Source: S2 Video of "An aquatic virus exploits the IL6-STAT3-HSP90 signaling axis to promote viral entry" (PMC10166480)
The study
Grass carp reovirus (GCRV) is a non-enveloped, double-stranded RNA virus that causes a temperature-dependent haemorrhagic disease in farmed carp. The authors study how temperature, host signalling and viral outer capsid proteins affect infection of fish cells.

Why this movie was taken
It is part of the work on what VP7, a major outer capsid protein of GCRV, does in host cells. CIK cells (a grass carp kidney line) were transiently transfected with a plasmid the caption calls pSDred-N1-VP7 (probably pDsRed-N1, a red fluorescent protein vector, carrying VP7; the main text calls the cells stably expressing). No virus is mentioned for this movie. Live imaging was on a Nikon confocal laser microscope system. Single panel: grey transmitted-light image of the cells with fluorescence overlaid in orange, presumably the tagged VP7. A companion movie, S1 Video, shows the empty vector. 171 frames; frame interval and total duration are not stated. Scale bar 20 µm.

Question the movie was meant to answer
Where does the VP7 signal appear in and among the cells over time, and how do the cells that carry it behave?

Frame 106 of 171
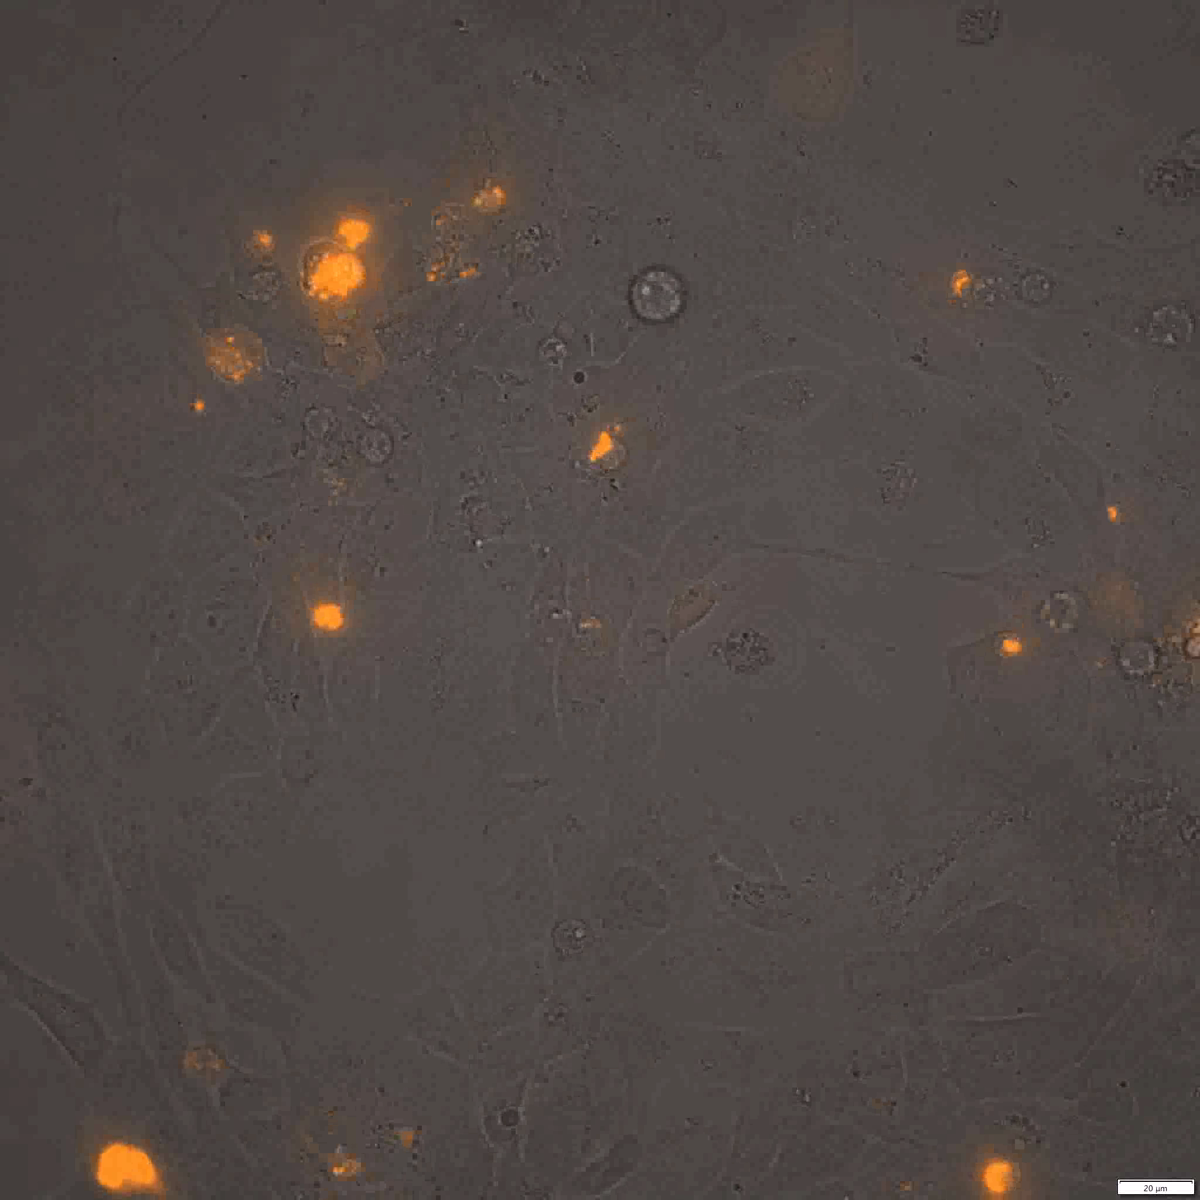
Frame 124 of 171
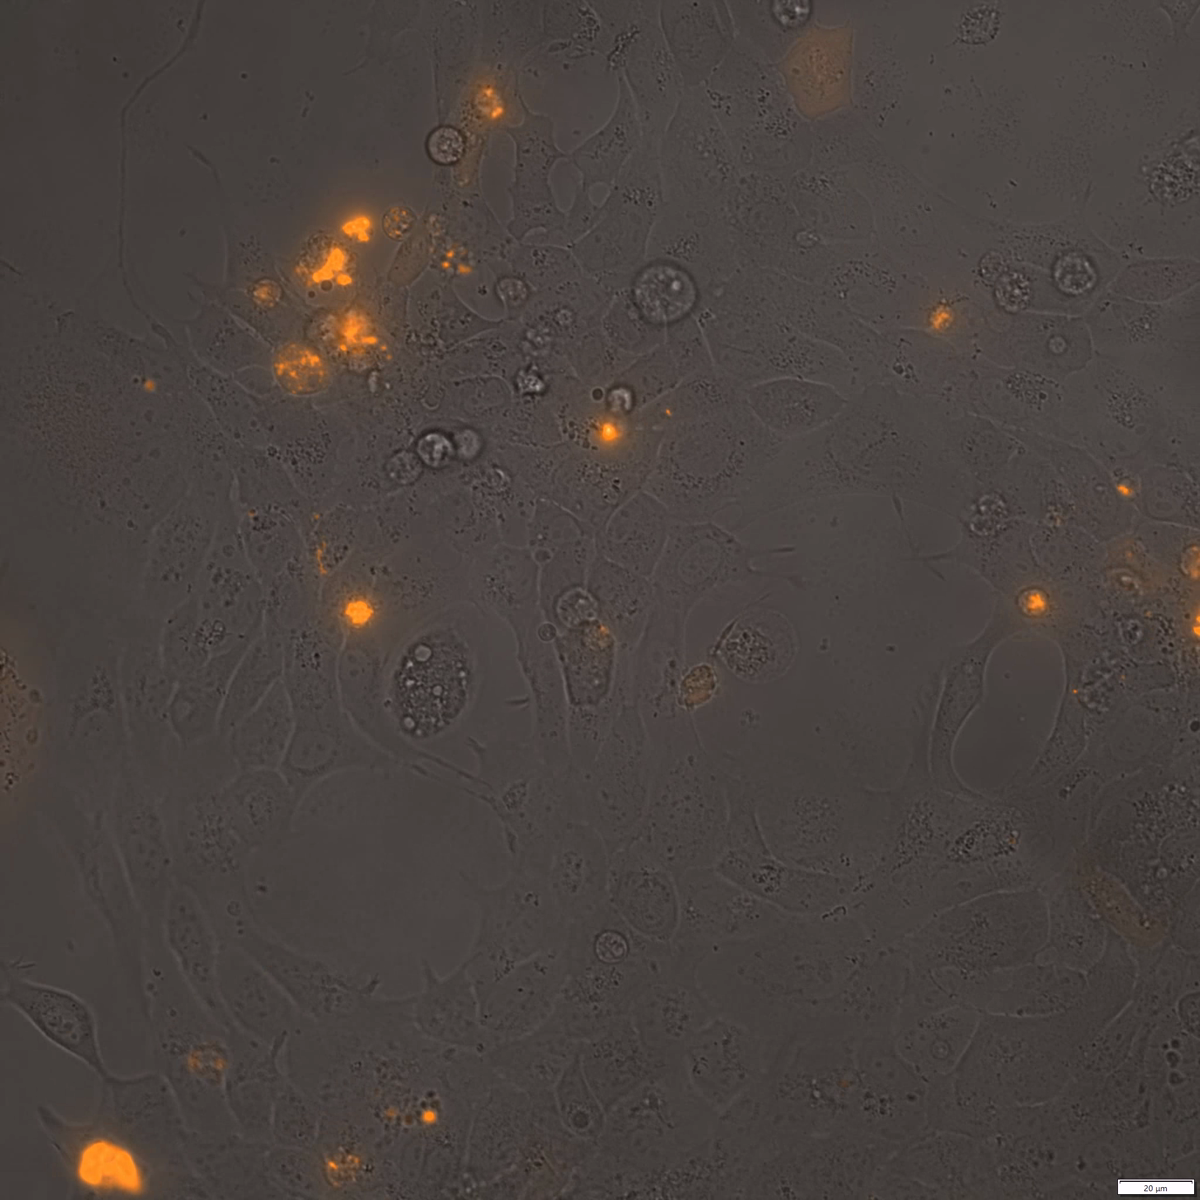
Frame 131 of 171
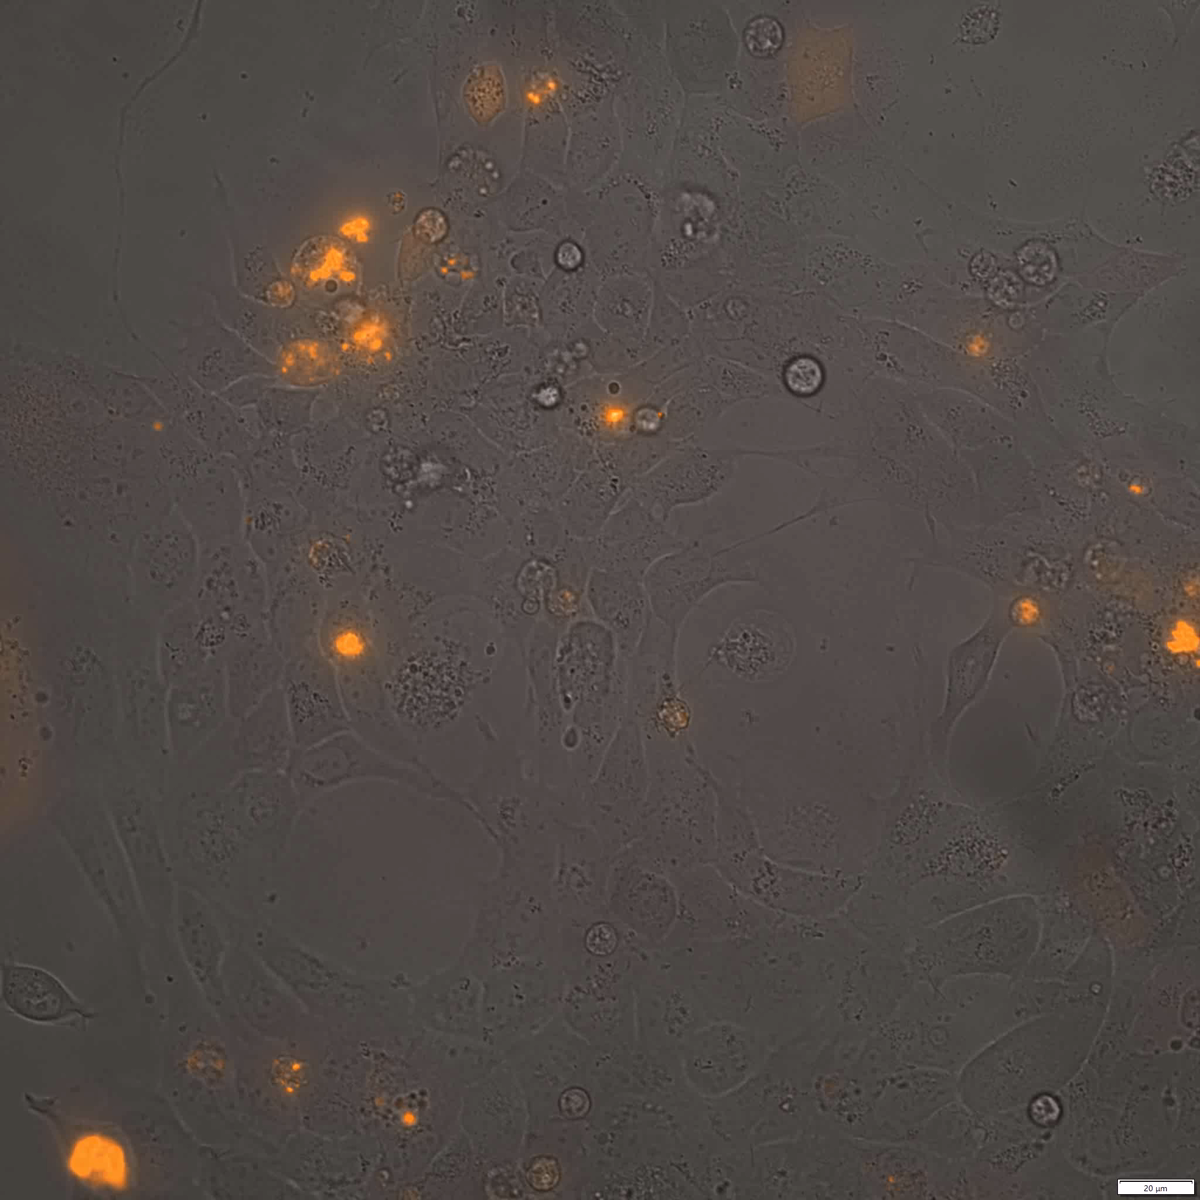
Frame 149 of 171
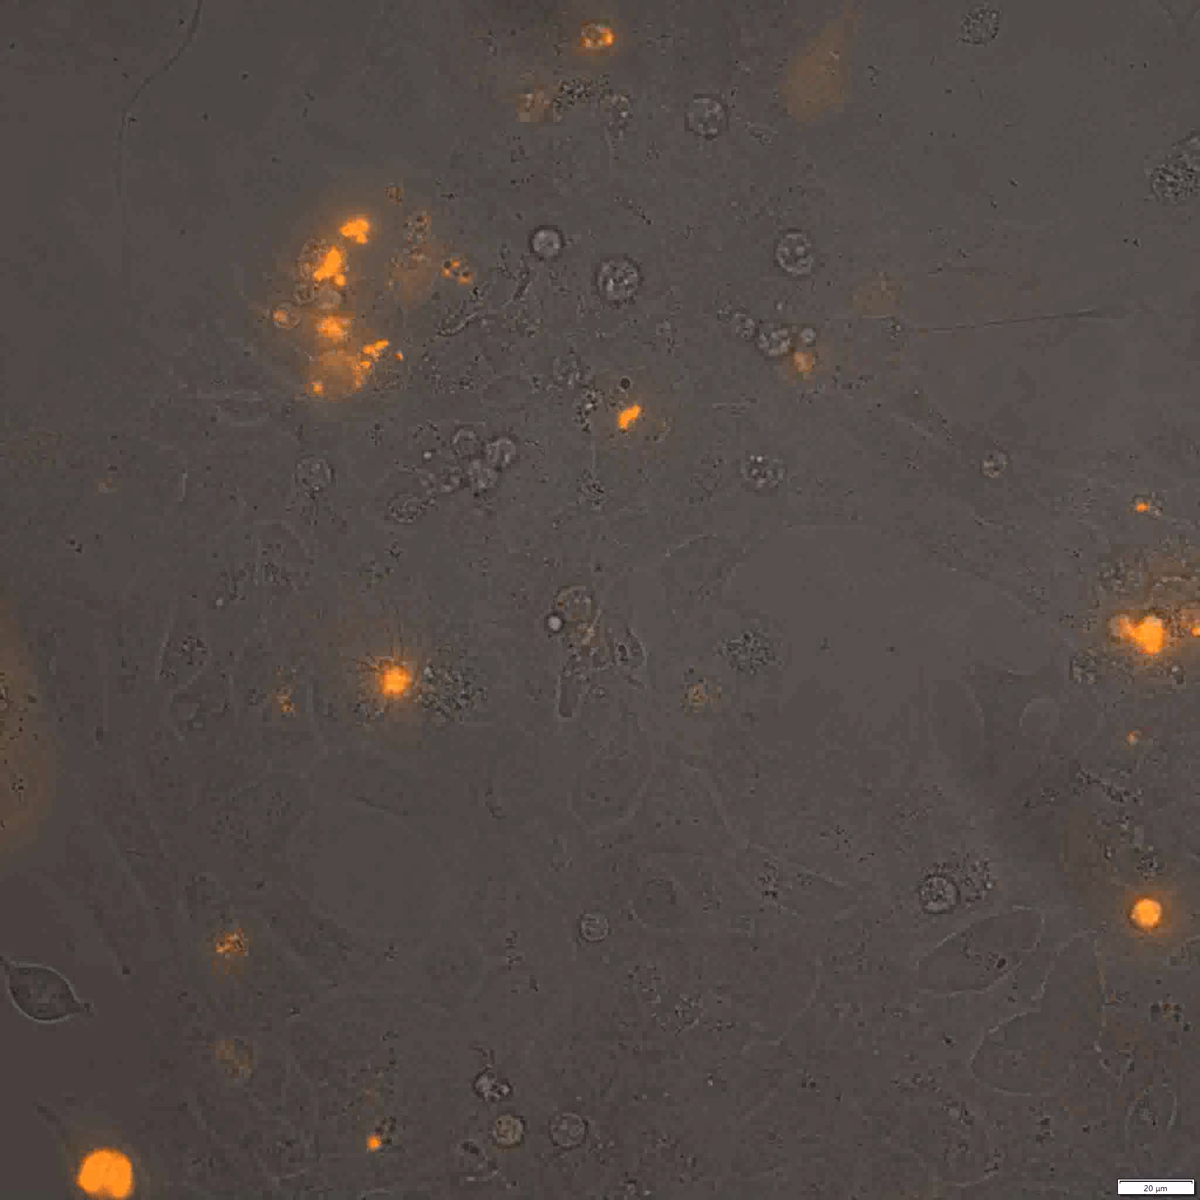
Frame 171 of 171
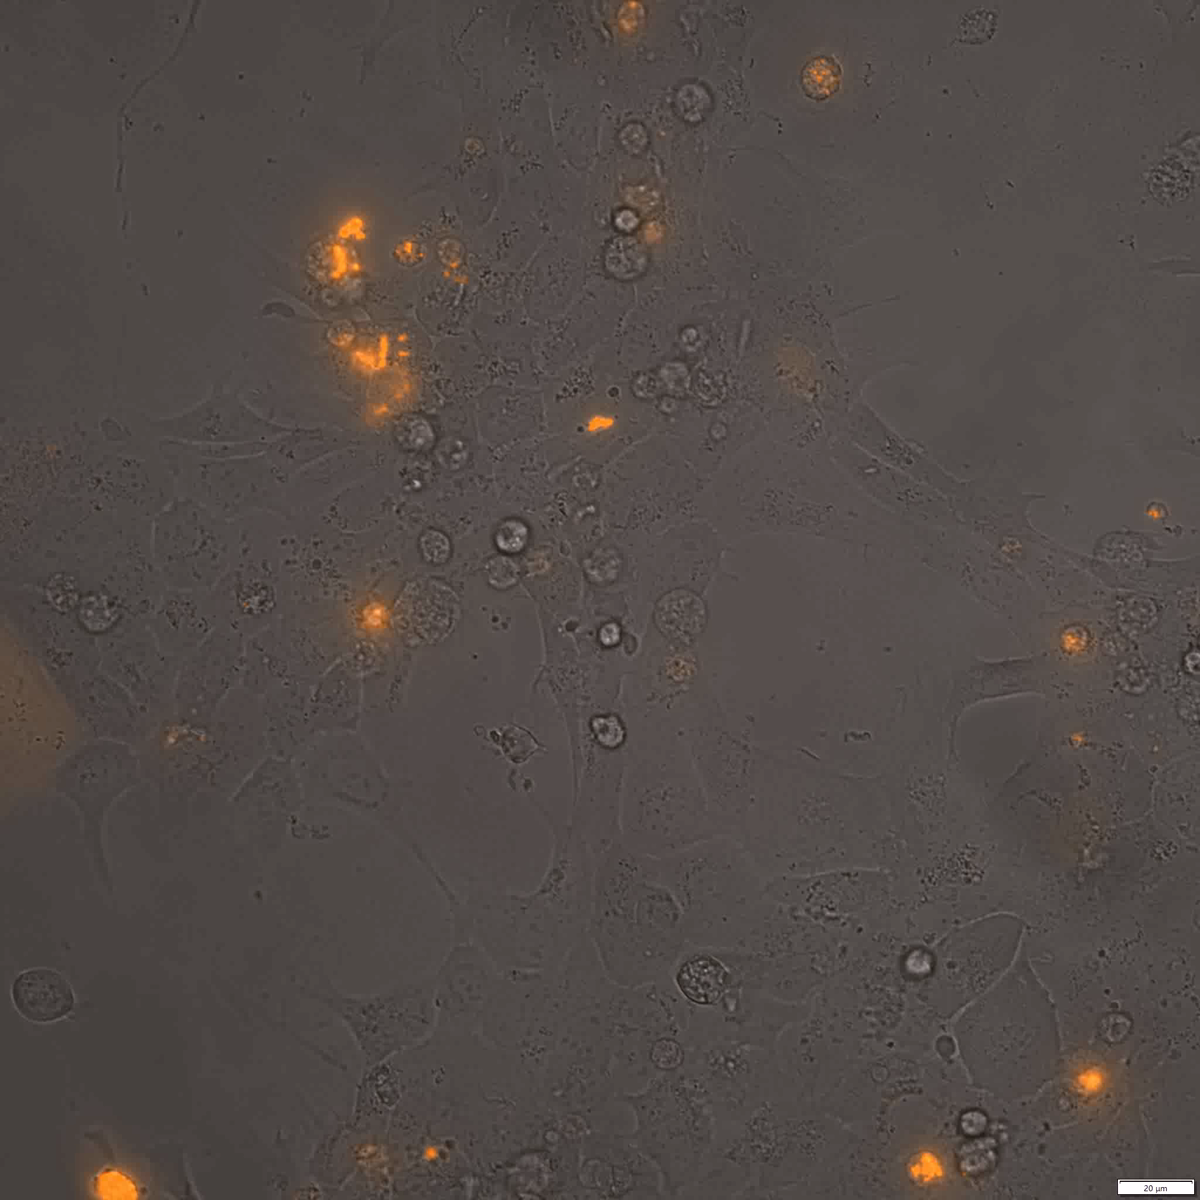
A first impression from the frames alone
Late VP7 bodies become rod-like or bar-like instead of round. Early granules look round (frames 8-20). From about 132-137 the main group contains elongated pieces, and by 161-171 several short rods lie side by side. The mid-sheet mass also ends as a bar (146-171). A liquid droplet should relax to a sphere, so lasting rods suggest solid, fibrillar or crystalline assemblies, or tubular compartments. This is inference: rows of unresolved granules or overlapping cells could look the same, and brightness saturation hides detail.

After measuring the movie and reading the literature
Viral protein clumps join without rounding up
Late in one movie, two clumps of a red-tagged fish-virus coat protein join end to end into a small bar that turns but does not round up, and two other clumps keep uneven outlines; elongated clumps are just as common early, so there is no general change from round to rod.

The tests that would settle the material state (FRAP, optical sections, an untagged or monomer-tagged VP7 in these cells) are not available, and the stated trend failed. Elongated bodies are no more common late (27% of detections in frames 131-171) than early (36% in 1-40), and 9 of 11 lasting elongated runs start before frame 131. Early bodies are often lumpy, and the mid-sheet mass was already elongated at 104-112.

What is seen is narrower. Cells making red-tagged VP7 carry bright bodies, whereas cells making DsRed alone are evenly coloured in the one control movie. In the lower part of the main group, two ovals touch at frame 149 and are one bar from 154. In all 8 frames where this single bar can be measured it is 23-25 pixels long, about 6.3 by 2.1 µm, while turning by about 30 degrees. The dip between its halves mostly fills by 164-167 without further shortening, although it is a little shorter than at first contact. The mid-sheet mass stays elongated through 139-171. An upper body keeps its lobed outline from about 130, but was still changing shape at 112. These are three late bodies picked by eye, not a sample.

The bar is best read as granules that stuck together and did not relax in the time filmed. That favours solid-like or very slow material, at about 60%. A row of touching vesicles, a very viscous droplet, or shape imposed by a rounded cell remain possible, since the display is near saturation and the frame interval is unknown. Assembly from granules argues against this bar being a growing fibre or crystal. Hardening with time is only a hint: one early join against one late join, at different thresholds, with the early body also growing.

The paper reports clusters and a 'bigger aggregate', read as cells pulled together; the passages found do not discuss body shape, and Fig 5K seems, by eye, to stop before the bar. The nearest paper opened, from the same group, already describes VP7 aggregates fusing into bigger condensates. What remains new is a bar and two uneven bodies that do not round up. Untagged VP7 alone is reported as diffuse in Vero cells, and tetrameric DsRed can aggregate, so the tag may contribute; that is inference across cell lines and an unstated DsRed version. Arrested, non-round condensates are known in general.

This is a modest, ordinary finding: a caution when reading VP7 'clusters', not evidence for a VP7 fibre or crystal.

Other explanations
1. Row of separate granules or vesicles in contact, perhaps held by a membrane (about 20%). For: dip at 156-157, earlier arcs of granules. Against: the dip mostly fills. Not excluded without sections, and it would hold even if each granule were liquid.
2. Very viscous droplets still relaxing (about 10%). For: neck filling, slight shortening after first contact. Against: no further shortening in 154-167, mid-sheet mass elongated through 139-171. Frame interval unknown, so no relaxation time can be given.
3. Fibril, crystal or tubular compartment (about 5%). For: straight bar, two short parallel neighbours in 168-171. Against: this bar came from joining granules, aspect only about 3.
4. Saturation, compression, focus or overlap alone (about 5%). For: clipped overlay, block artefacts, defocus of the mid-sheet mass. Against: bar size steady over 8 frames at threshold 150; mid-sheet steady at thresholds 120 and 170.
5. Shape set by the surrounding cell or debris: the mid-sheet and upper bodies lie in or near rounded cells. Not excluded; can act together with the best reading.

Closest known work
Nearest: PMC10269764 (text opened; its figures and videos not seen). Same group and pDsRed-N1-VP7 in GCO cells with HSP70, a picture per 15 min: 'scattered aggregate signals were observed at first and fused into bigger condensates over time'. Same: VP7-DsRed bodies join. Left as new: one join that stays bar-shaped, and two bodies with lasting uneven outlines.
PMC4418822 (opened): untagged GCRV VP7 alone in Vero cells is diffuse. Differs from the tagged pattern here.
PMC8924231 (opened): simulated condensates that harden faster than they fuse end up aspherical. Same kind of outcome, other proteins.
PMC5342341 (opened): tetrameric DsRed aggregates in mouse tissues; not a VP7 fusion.
PMC2678115 (opened): DsRed-Express2 was mutated to decrease higher-order aggregation of the tetramers.
PMC4440517 (opened): EGFP or mCherry tags enhance aggregation or degradation of caveolin-1.
PMC8811844 (abstract only): arrested coalescence of FUS condensates.

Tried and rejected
Shape by epoch and size at two thresholds and on tracked bodies: the general round-to-rod trend is rejected. Some size classes rise late (for example 150-400 px at threshold 100: 47% above aspect 2 in frames 1-20, 12% in 51-90, 50% in 151-171), but early is as high. A strict filter (aspect above 2.5, solidity above 0.88) found almost nothing at any time. Five automatic relaxations are not used as proof of liquid behaviour. Backward tracking of the mid-sheet mass was lost before 135; the linked track covers 87-134. One crop mostly missed its target cell. A search for rod-shaped capsid inclusions gave nothing on VP7. Not run: matched join comparison, ellipse baseline, count of all late bodies; one call remained and was kept for filing.

